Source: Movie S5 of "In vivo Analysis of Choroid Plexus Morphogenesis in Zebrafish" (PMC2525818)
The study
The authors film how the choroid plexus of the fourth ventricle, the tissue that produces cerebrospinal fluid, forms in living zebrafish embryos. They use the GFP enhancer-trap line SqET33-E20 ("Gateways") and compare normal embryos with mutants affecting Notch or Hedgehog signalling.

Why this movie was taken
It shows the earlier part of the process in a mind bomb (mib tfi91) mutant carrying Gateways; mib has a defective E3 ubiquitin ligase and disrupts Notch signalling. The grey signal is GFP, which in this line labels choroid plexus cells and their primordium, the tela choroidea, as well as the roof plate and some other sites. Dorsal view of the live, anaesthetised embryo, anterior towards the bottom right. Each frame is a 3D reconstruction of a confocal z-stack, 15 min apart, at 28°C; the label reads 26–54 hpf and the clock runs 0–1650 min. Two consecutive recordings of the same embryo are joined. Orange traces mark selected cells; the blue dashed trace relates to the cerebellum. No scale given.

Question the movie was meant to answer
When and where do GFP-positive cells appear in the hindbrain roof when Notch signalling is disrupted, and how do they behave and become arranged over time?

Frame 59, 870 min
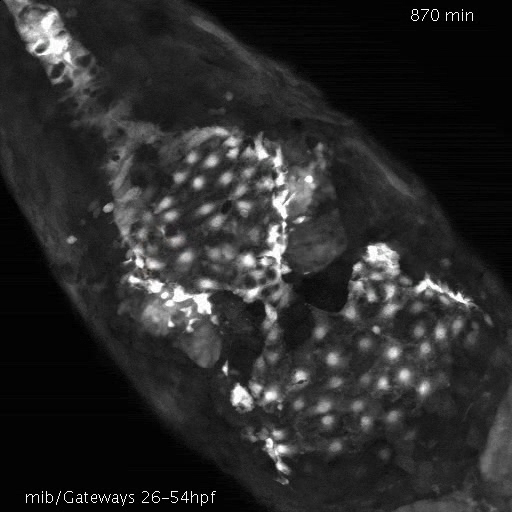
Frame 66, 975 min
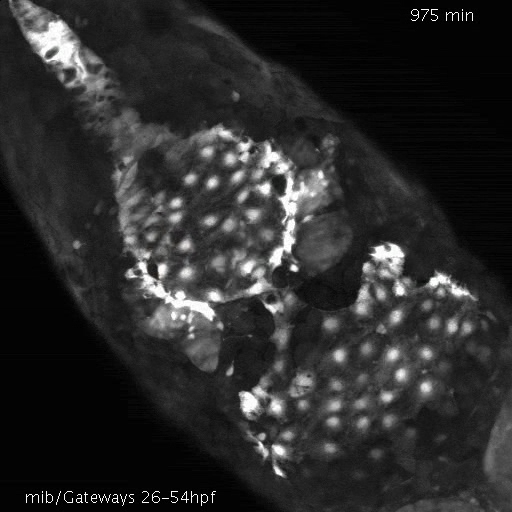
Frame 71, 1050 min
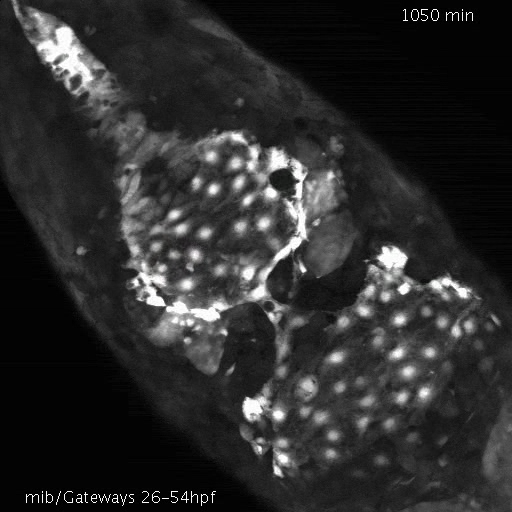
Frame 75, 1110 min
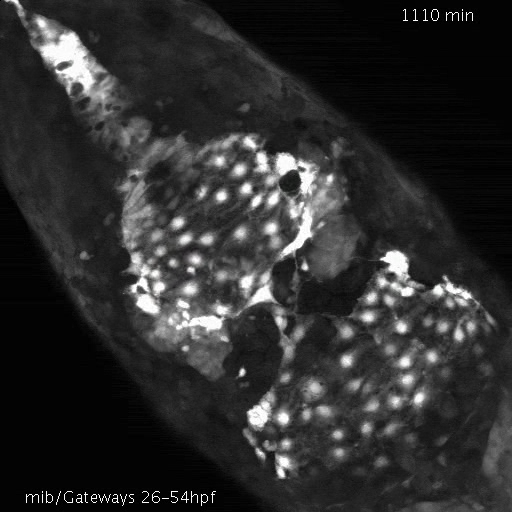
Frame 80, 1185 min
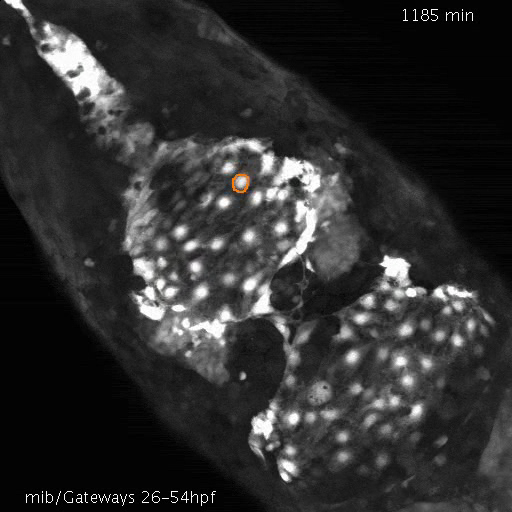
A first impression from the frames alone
A honeycomb of small round GFP-negative spaces gives way to one large, smooth-rimmed teardrop space. Seen: at about 840-945 min GFP-positive cells outline several similar, cell-sized round spaces. By about 975-1050 min fewer small ones remain and one space has expanded well beyond a cell, with a smooth convex rim and a thin stretched border band. Dim round bodies lie inside it, and it becomes angular by about 1410 min. Inference: the change from many small to one large space resembles coarsening of small lumens into a cyst, a possibility the notes do not consider. The dim bodies instead favour a cluster of GFP-poor cells being released from the epithelium. A mixture is possible.

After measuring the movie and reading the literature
Big dark pocket not shown to be merging
In one Notch-defective zebrafish embryo, a cluster of small dark spots at the edge of the developing brain roof is followed by one large dark pocket, which first shows as a separate slit at the outer edge and later joins neighbouring unlabelled tissue, so merging of small fluid spaces into a cyst is not shown, though the 15-minute intervals cannot exclude that some spots joined it.

The tests that would separate lumen from cells (membrane label, dye, z-slices, faster sampling) cannot be run on this movie. What follows is one pocket in one embryo.

In mind bomb embryos the GFP-labelled roof of the fourth ventricle is split into patches by a GFP-negative belt. The first reader saw, at the anterior corner of the posterior patch, a honeycomb of small dark spaces giving way to a teardrop, and suggested lumens coarsening into a cyst or release of GFP-poor cells.

Both stages are there. A local detector finds 0-3 ringed spots per frame before frame 56, 5-8 in frames 56-63, and 1-3 in frames 64-66; the slit described below is among those counted at 62 and 63, and later counts fluctuate between 1 and 4. The spots are mostly 6-12 px across, below the 17 px nuclear spacing. The large space is present from frames 66-67 and grows from 488 px at frame 67 to about 1283 px at frame 78 on the outlines that passed inspection, about two to five cell territories.

The link between them is not shown. The large space first appears as a slit in the bright lateral border at frames 62-63 while other spots remain to its left, and one spot survives beside it to about frame 72. Against this, at frame 65 the watershed puts the slit and a neighbouring spot in one basin, and at 66 the pocket covers a former spot position. Some merging may therefore happen between frames.

The pocket's grey level is close to the adjacent belt tissue, it holds dim rounded bodies, and its right wall is a thin strand facing the belt; by frames 90-97 it is continuous with the belt. Grey level cannot tell fluid from unlabelled cells. The best account, inferred at about 60%, is an inlet of belt tissue opening as the patch pulls back; release of GFP-poor cells and coarsening of lumens remain possible.

The other mib movie shows small spots at the equivalent corner but no teardrop. Normal S4 has dark gaps too, and the global detector cannot separate mutant from normal. Two other dark holes open and close in this embryo.

The paper reports the belt, not this detail; Fig. 5E shows small spots unremarked. The searches gave no direct match. This is a minor detail of a known defect.

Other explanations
1. Small lumens coarsening into one cyst, about 12%. For: spots drop from 5-8 to 1-3 per frame as the pocket appears; one basin joins slit and spot at frame 65; convex rim. Against: the slit is separate at 62-63, the pocket contains dim bodies, one spot persists beside it, and the later spot count is not monotonic.
2. Cluster of GFP-poor cells released from the honeycomb into the pocket, about 15%. For: spots vanish at 64-66 and dim bodies appear in the pocket from 68; grey centres in some spots at 62-63. Against: 0 bodies could be followed from spot to pocket.
3. Rounded tear in a tense sheet, about 9%. For: the border thins, and 2 other dark holes open and close in this embryo. Against: the contents.
4. Rendering or occlusion artefact, about 4%. For: an unlabelled overlying body can look like a hole in a projection. Against: features persist over many frames and move with the tissue.

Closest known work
Nearest opened: PMC2525818, the source; same movie, reports the GFP-negative belt. Left as new: only that one discrete pocket opens at a patch corner and later joins the belt, seen once.
PMC2528000 (passages opened): DAPT from 50 hpf enlarges the choroid plexus as a laterally spread monolayer; later stage, different perturbation, no holes in the passages seen.
PMC5770639 (passages opened): Gateways and mib in circumventricular organs; no such spaces in the passages seen.
PMC6395062 (one passage opened): normal roof origin; no mib hit.
PMC8445475, PMC10656516 (not opened, search abstracts): lumen coarsening and microlumens; same idea as the first reader's inference, not demonstrated here.
PMC10008632 (not opened, abstract): contractile sheets open holes; bears on the tear rival.

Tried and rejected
Whole-frame detector across movies: main up to 14, S6 up to 12, but normal S3 up to 16, so it does not discriminate and is not used as a negative. Threshold areas leaked into the background. Watershed failed or leaked in many frames (for example 66, 69, 70, 72, 84, 90), so growth rests on a few checked outlines. Local registration gave about 11 px in x and 5 px in y of smooth drift over frames 56-69, so drift does not explain the sequence. Normal S4 also has larger dark gaps beside the sheet, so dark gaps alone are not mutant-specific.

